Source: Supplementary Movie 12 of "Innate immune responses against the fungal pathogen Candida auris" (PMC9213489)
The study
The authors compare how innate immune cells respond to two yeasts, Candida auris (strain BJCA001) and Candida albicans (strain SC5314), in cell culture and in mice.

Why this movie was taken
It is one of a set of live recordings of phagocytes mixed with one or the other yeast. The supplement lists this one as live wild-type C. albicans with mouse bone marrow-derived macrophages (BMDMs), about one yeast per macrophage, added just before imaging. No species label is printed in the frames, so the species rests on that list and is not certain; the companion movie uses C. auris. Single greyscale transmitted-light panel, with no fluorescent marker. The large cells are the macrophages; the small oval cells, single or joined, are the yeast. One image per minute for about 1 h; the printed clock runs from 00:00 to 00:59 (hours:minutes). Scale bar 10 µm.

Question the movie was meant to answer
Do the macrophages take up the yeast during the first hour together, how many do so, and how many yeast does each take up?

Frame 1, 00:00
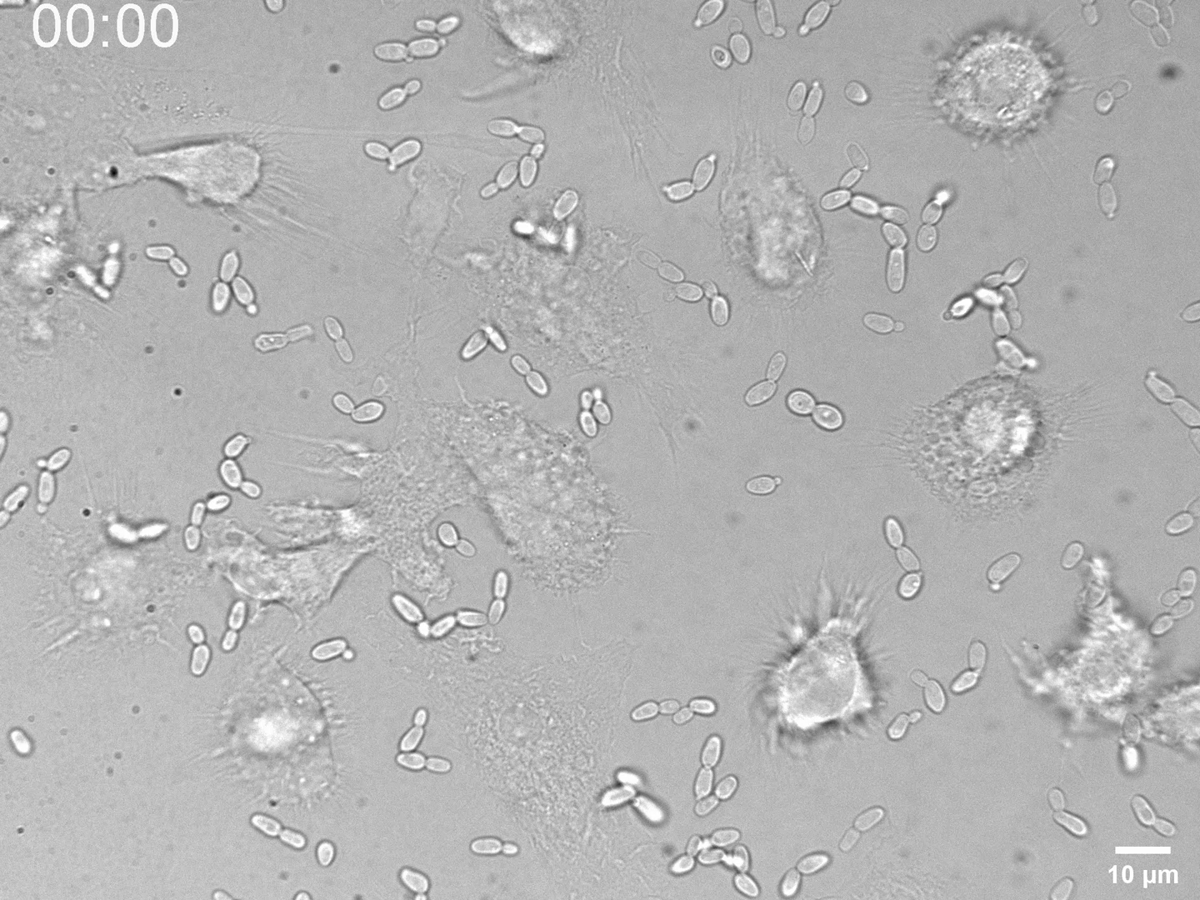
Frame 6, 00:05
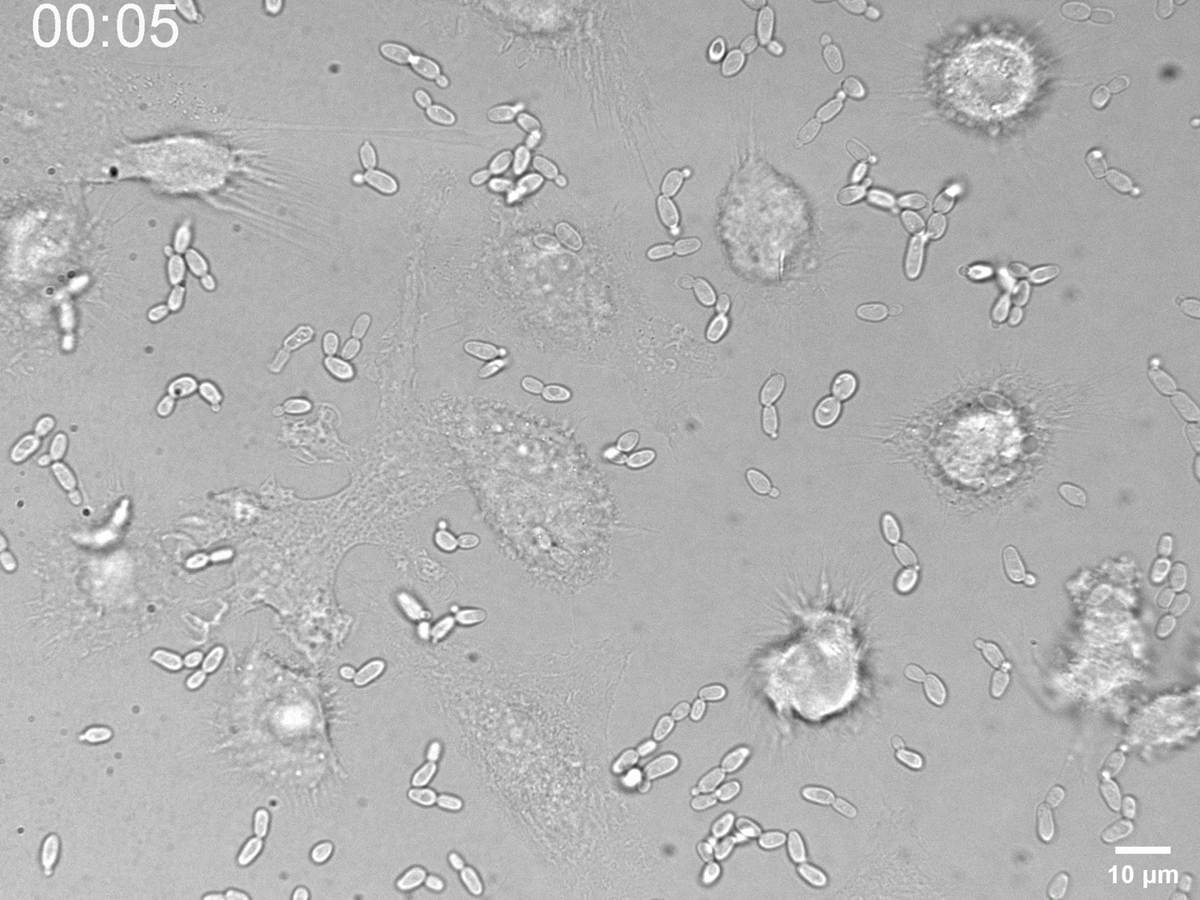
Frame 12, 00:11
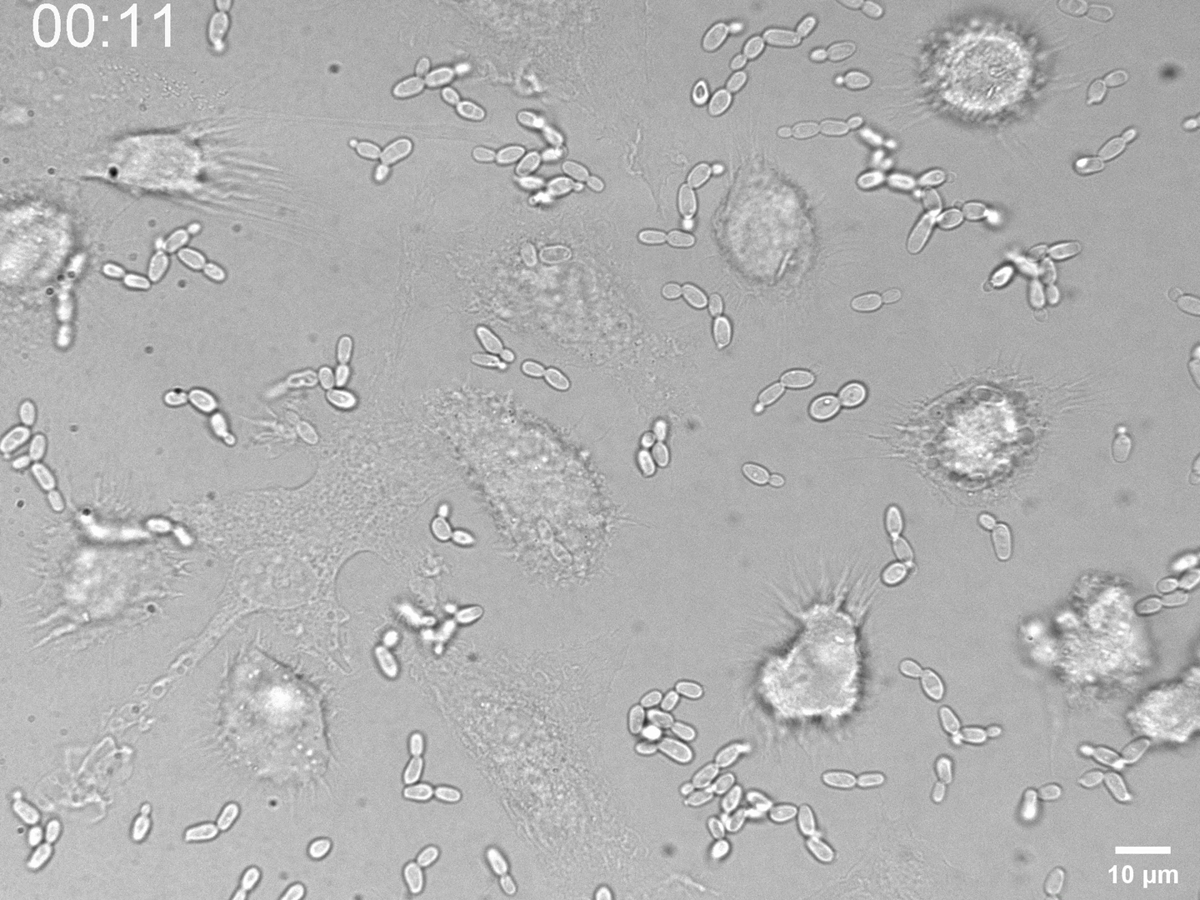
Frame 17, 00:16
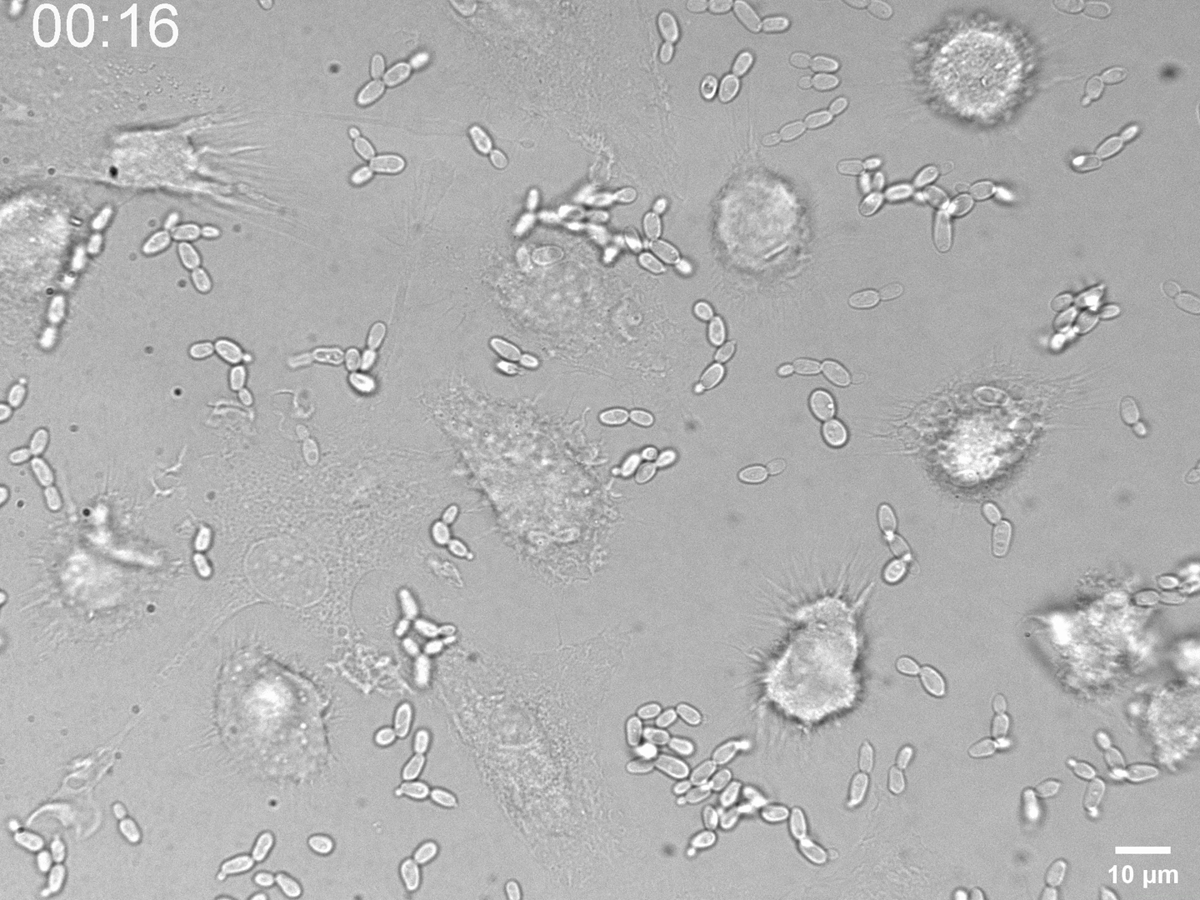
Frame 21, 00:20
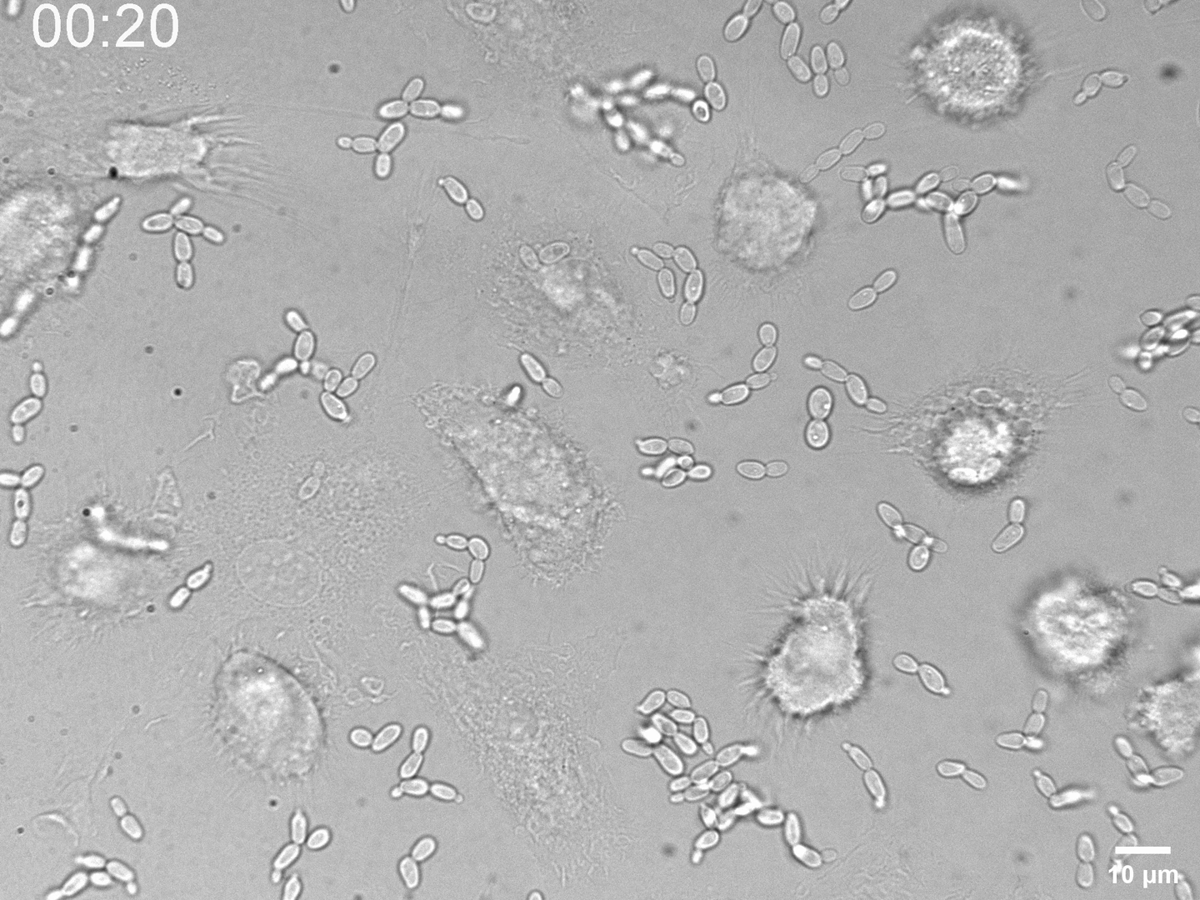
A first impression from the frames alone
A yeast pair sits untouched beside the spiny macrophage for over half an hour, grows into a chain toward it, and is then engulfed from the grown end. Seen: one joined pair stays at nearly the same place, a few micrometres from the macrophage, from 00:00. It keeps its position while other yeast tumble, so it is probably loosely stuck to the substrate. It adds cells at both ends. A new bud on the end facing the macrophage is visible by about 00:31-00:32, and by 00:37 it is a four-cell chain with that end at the fringe. A sleeve then starts from that end at 00:38, spans the chain at 00:39, and is drawn back by 00:42. Inference: the macrophage did not go to its prey. Budding closed the gap, and physical contact, or the fresh wall of the new bud or bud neck, set off the cup. Bud scars and necks are known places where β-glucan is less masked, so a young end could be a better trigger than an old one. The notes describe the capture but do not link it to the preceding growth.

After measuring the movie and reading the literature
A yeast buds into a macrophage's reach
In one event, a yeast pair lying about 4 µm from a nearly stationary macrophage was left uneaten for over half an hour, grew a new bud that reached the macrophage's fringe, and was swallowed starting at that bud a few minutes later.

This is one event, and the tests that would show cause (non-growing yeast at the same distance, wall staining, actin imaging) cannot be run on these files.

A joined yeast pair lies beside a spiny macrophage from the first frame and can be followed until capture. The smaller cell doubles in projected area, a bud appears on the far end, and by about 0:23-0:26 a second bud appears on the end facing the macrophage, a few minutes earlier than the first reader thought.

The claim that the yeast closed the gap holds here. Tip to dark fringe was 4-5 µm for the first 18 minutes, 2.4 µm at f32 and 0.6 µm at f38. The tip advanced 7.4 µm. Drift gave 1.3 µm and rotation about 1.1 µm, together about a third; most of the rest was growth. The macrophage's edge receded. Without the new bud, the chain's end would still have been about 4 µm away at f38. A short spike on the fringe seems to meet the bud at f33-35. At f39 a sleeve covers the bud and its neighbour while the mother is bare; a minute later it spans the chain, which is drawn in by f42-43.

"Untouched" is less secure: visible spines came within 2-3 µm early on, and finer ones would not be seen.

That a young wall or neck set off the cup is not supported beyond coincidence, since the bud was simply the nearest part. Of four contacts followed in this movie, two led to uptake: this chain and a second one at the same cell, about 9 min after reaching its fringe. Two did not: chains beside a neighbouring macrophage for about 15 min, and a chain held by the left macrophage that later came off. Of three captures followed in all, only this one came after growth closed a gap; in Movie 14 the macrophage moved to the chain. PFA-killed yeast are also taken up, so growth can make contact but is not required.

The nearest paper opened reports 5.5 min for end-on engulfment of C. albicans hyphal cells, with the end met apparently random. The delay here is ordinary. The source paper's figures count uptake and do not describe this event.

The species label matters. Fig. 2f labels what looks like this field as C. auris, and Movies 11 and 13, listed as C. auris, form germ tubes. The list probably swaps the species, so the prey is most likely C. auris.

Overall: a real, well-resolved single event with a simple geometric explanation; the molecular reading is untested.

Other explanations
1. Young bud wall or neck is the specific trigger. For: the bud was touched first. Against: it was the nearest part, so age and position are confounded; chains with small buds lay beside the neighbouring macrophage from about f35 to f50 without visible uptake. About 10%.
2. Macrophage went to the prey. Against: body edge receded to f38; only a roughly 1 µm spike at f33-35. About 7% as main cause.
3. Drift or rotation brought the yeast in: 1.3 plus about 1.1 of 7.4 µm. Contributor, not main cause.
4. Earlier hidden filopodial contact with delayed activation. Visible spines were 2-3 µm from the tip in f1-6; finer ones would be missed. About 20%, compatible with growth.
5. Macrophage became more active late: the same cell took a second chain at f49-51 after that chain had lain at its fringe from about f41. About 20%, not exclusive.

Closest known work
Nearest: PMC3305454 (opened, passages). C. albicans and macrophages minute by minute; the end first met appears random; end-on contact is engulfed faster (5.5 min vs 8.8 at an angle and 9.5 side-on); germ tubes can be taken apex-first. Same: elongated fungus, end-first uptake, similar delay. Left as new: only that budding, in one followed case, carried the yeast into reach; the passages read do not describe this.
PMC3791455 (opened, passages): filopodia hold surface-bound E. coli, then a lamellipodium lifts it. Same: local protrusion onto a stuck target. Differs: bacteria, no target growth.
PMC9589029 (not opened): timing of phagocytosis across fungal cargoes.
PMC4990711 (not opened): some C. auris isolates fail to release daughters, which fits the chains.
PMC8775328 (not opened): control of β-glucan exposure in C. albicans.

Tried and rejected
A first segmentation crashed. A second merged neighbouring yeast with the chain and missed the faint bud at f25-32; replaced by watershed tracking, which still missed the bud before f33, plus dark-outline minima along the tip row, chosen by eye. A search for substrate markers found only camera-fixed spots. Searches on end-on engulfment, filopodial capture and C. auris live imaging found no report of this event. The neutrophil movies were not opened. The young-wall trigger was rejected as unsupported.

